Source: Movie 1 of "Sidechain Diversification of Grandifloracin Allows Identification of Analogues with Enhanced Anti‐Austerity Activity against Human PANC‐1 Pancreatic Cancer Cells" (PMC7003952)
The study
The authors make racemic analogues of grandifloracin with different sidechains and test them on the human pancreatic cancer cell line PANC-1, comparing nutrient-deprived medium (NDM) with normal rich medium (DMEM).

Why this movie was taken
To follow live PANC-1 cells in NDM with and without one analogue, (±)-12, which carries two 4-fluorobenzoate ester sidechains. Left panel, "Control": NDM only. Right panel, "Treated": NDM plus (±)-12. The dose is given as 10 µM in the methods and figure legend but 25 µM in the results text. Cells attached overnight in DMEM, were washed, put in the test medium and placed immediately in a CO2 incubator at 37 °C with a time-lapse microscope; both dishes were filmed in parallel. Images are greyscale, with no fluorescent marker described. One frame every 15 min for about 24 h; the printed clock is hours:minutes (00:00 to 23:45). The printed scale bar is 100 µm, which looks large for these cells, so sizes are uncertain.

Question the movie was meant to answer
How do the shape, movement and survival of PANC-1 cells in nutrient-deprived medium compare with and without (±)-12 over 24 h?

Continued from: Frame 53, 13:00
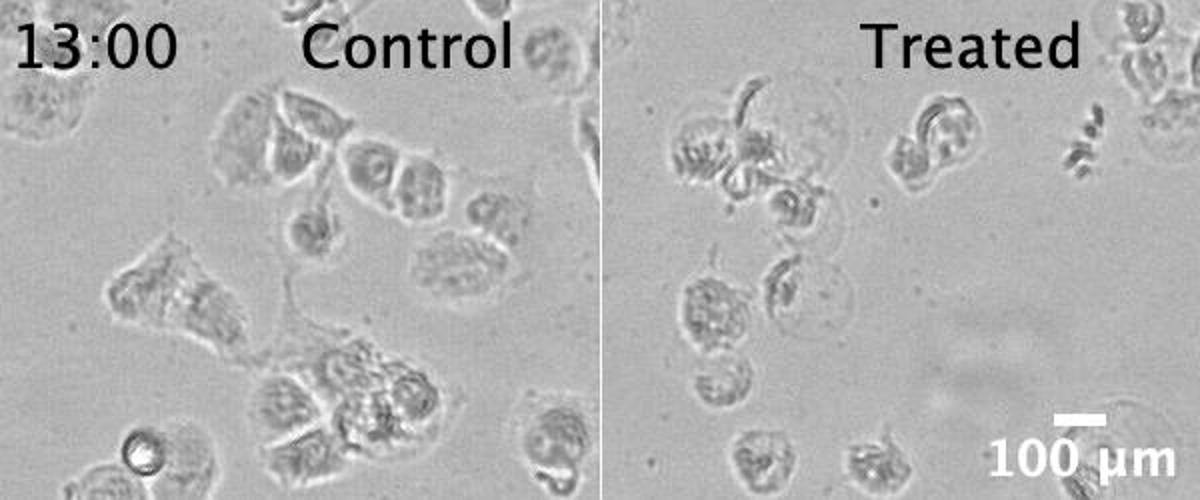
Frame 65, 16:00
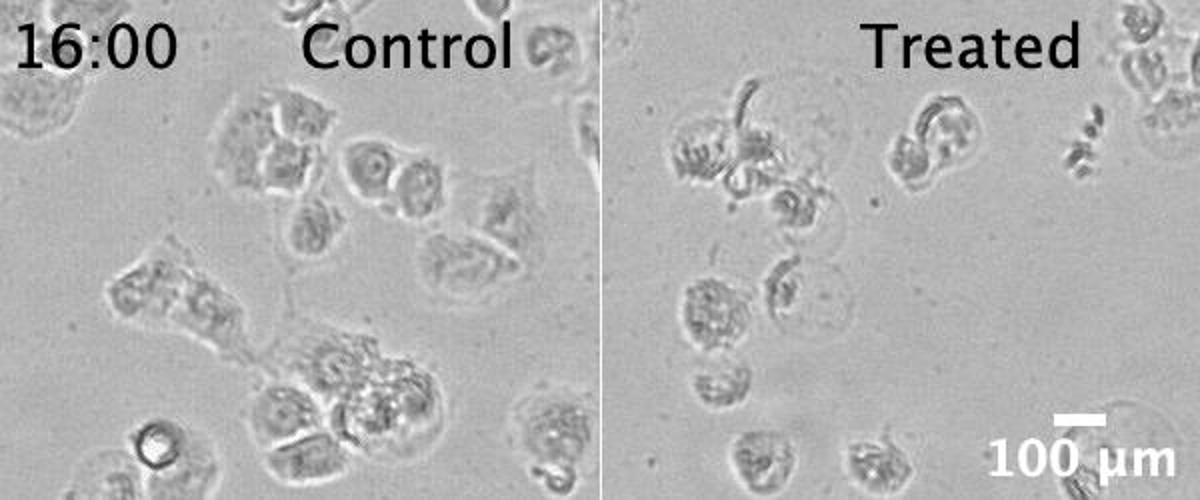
The two dishes have now diverged: most starved control cells still spend energy on spreading and contact remodelling, though more slowly than in the first hours, while the treated cells look like inert remains. The upper control cell of the chain-end pair flattens progressively into a broad, thin sheet and meets its neighbour along a straight diagonal border, probably through actin-driven lamella growth and cell-cell adhesion. The topmost chain cell withdraws its pointed tip by about 14:30 and turns blocky, opening a gap from the neighbouring pair. The large round control cell broadens with a ragged edge but keeps its bud, so local stress has not become lytic swelling. Two controls are exceptions to this activity: the bright sphere and the bright, lobed body beside the branched cell hold their form without respreading, so they may be dead.

Among treated cells, the balloons keep their diameter, and specks inside the first chain balloon hold their places, as expected once osmotic flow has ended and no cytoskeleton is active. Only the small lower chain cell changes, its upper rim fading to leave a cap, probably passive collapse. No treated cell recovers or respreads.

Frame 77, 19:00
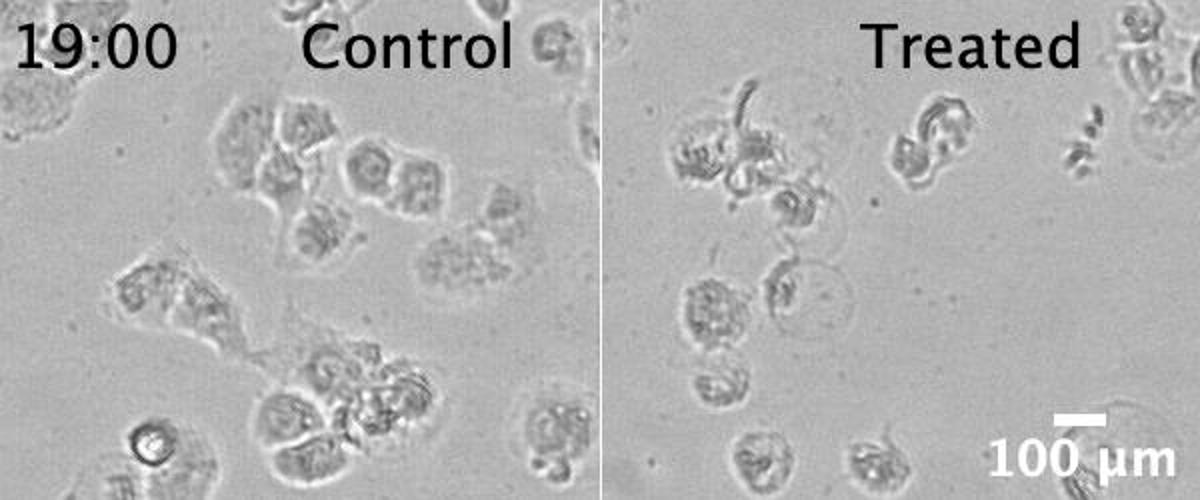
Starved control cells still pay for motility at 19 hours, but several are now losing spread margins, so tolerance of starvation looks uneven. In the upper chain, the broad outer cell narrows gradually, and the small cell tucked against it, compact until about 17:30, sends a tapering sheet down alongside the cell below by 19:00. That lower cell also widens on a thin lamella, so actin protrusion and new adhesion continue.

The chain-end pair declines instead: its crisp diagonal border breaks up from about 18:00, the upper cell's sheet fades around a smaller dense body, and the lower becomes granular and bumpy. The lobed group's outer lamella fades, and its bright central body hardly changes from hour to hour, more like the treated remains than its moving neighbours. The large round cell shows dense contents inside a smoother pale rim. Retraction is possible, but starvation injury is now plausible.

Treated cells stay fixed, with no respreading, fitting dead remains.

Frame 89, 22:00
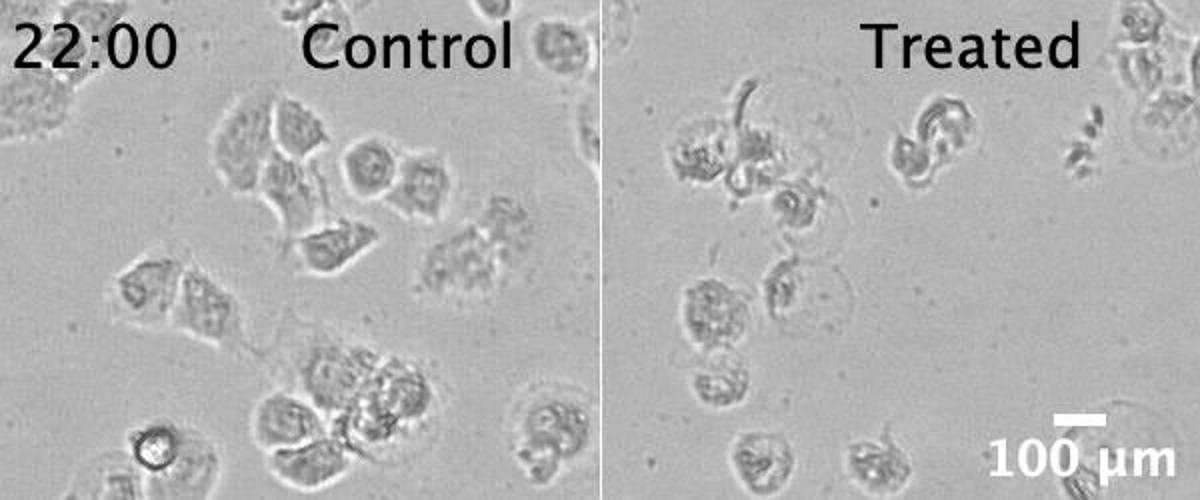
At 22 hours the starved control cells can still build tension and turn over adhesions, so nutrient deprivation alone has not stopped their motility. In the upper chain, the lowest cell pulls in its thin skirt between 19:00 and 20:00, becomes a crisp-edged wedge with a pointed outward process, then holds that shape. Actomyosin contraction along an anchored axis probably drives this. The tapering neighbour keeps its sheet reaching down to the wedge's inner end, even as a gap opens beside it. In the isolated pair, the contact becomes a sharp pale seam by 21:30, and the cell nearer the cluster shortens, leaving a fine strand outside, probably a retraction fibre.

The chain-end pair stays granular and ragged, but its upper cell re-broadens by 20:00, so its decline is not simply progressive. The large round cell keeps its pale rim and lower lobes; injury remains possible there. The bright control sphere crumples into small lobes between 20:00 and 20:30, then is round again by 21:00. This could be a late burst of blebbing or passive deformation, so its death is not certain.

Treated cells keep their outlines and contents fixed, with no recovery, as expected of dead remains.

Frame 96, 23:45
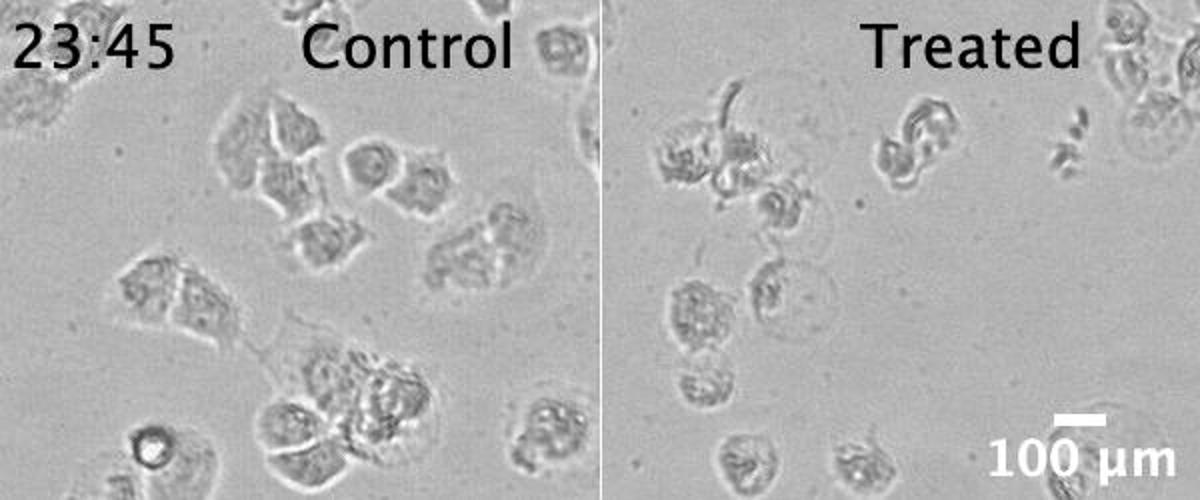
At the end of the 24 hours, starved control cells can still retract and spread, so nutrient deprivation alone has not exhausted their motility. The lowest upper-chain cell keeps its pointed outward process until about 22:30, then draws it in and becomes a blocky, short-cornered body by 23:15, probably by actomyosin contraction as the distal adhesion releases. In the chain-end pair, the boundary between the cells sharpens again by 22:30 and the upper cell gains a broad, pale margin from about 23:00. Renewed lamella growth is likely, which would make its earlier decline at least partly reversible, though early swelling could look similar. The large round cell remains lobed, and the bright sphere and the lobed body beside the branched cell have not respread, so a few controls have probably been injured or lost.

Treated cells shift together without changing shape, which is stage movement; the balloons and their marginal crescents stay fixed. Overall, (±)-12 turned starvation that most controls tolerate into asynchronous, lytic-looking death, mostly between 2 and 11 hours. Without a viability dye or a rich-medium dish, the movie cannot prove membrane rupture or show that killing requires starvation.

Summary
PANC-1 cells crawl and hold contacts by spending ATP on actin protrusion, actomyosin contraction and adhesion turnover; ion pumps also need ATP to control cell volume. Most starved controls kept these processes running. Rounded cluster cells flattened and spread by 01:45–02:45, contacts were rearranged throughout, and cells were still retracting and changing margins at 22:30–23:45, though more slowly than at first. A few controls did badly: one rounded cell turned bright and budded from about 00:45, shrank to a sphere and never respread, and another balled up by 04:15 and stayed a bright, lobed mass. Others looked stressed after about 18:00.

Cells given (±)-12 also began attached and often spread, but mostly tightened with little new protrusion by 01:45. From 02:15 they failed one by one, starting in the group beside the debris: a textured cell became a pale, smooth balloon, often within one or two frames, with dense contents pushed aside. The spiny cluster failed at 05:30–06:45, the small upper pair by 09:15, and the last angular cell, above the debris, by 11:15. Remains then settled or slumped without respreading. Energy failure, weakened ion pumps and water entry probably explain this, but none was measured.

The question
Partly answered. Shape and movement differ clearly: most starved controls spread, retract and exchange contacts for 24 h, whereas treated cells tighten, swell asynchronously and become inert. Compare 00:00, when both dishes look viable, with 02:45 (first balloons), 06:45, 13:00 and 23:45. Survival is strongly implied: nearly all treated cells in view look dead by about 11 h, while most controls still look alive. Death is inferred from shape and lost motility, without a viability dye. One small field per condition gives no survival rate, a few controls are probably injured or dead, the dose is inconsistently reported, and no rich-medium dish tests whether killing requires starvation.

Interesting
1. Movement is lost well before volume control. Before they failed, several compact treated cells kept nearly the same image over 45 minutes (similarity about 0.8–0.9, against 0.3–0.6 in the moving control groups), then most collapsed within 15–30 minutes, at times ranging from 2 to 11 h. Each cell may cross an energy threshold set by its own reserves. The timing is clear; the cause is a guess. Another anti-austerity compound drains ATP in starved PANC-1 cells [PMC5666428]. Single-cell ATP sensors with a membrane-potential dye could test it.

2. Several balloons keep a dense crescent inside a pale, smooth boundary for many hours. Membrane may detach from a collapsed cytoskeleton, giving oncosis-like rather than classic apoptotic death. A different anti-austerity compound filmed in the same way gave shrinkage and rounding after 8 h and blebbing after 11 h [PMC7911922], so the route may depend on the compound. I am confident of the shape, moderately of the interpretation. Membrane and actin labels, propidium iodide, a caspase reporter and osmotic protectants would help.

3. The control chain-end pair becomes granular and ragged from about 18:00, yet its upper cell broadens by 20:00 and has a wide pale margin at 23:45. This could be reversible starvation stress or slow swelling; my confidence is low. Longer filming with a viability dye, and nutrients restored in some dishes, would separate these.

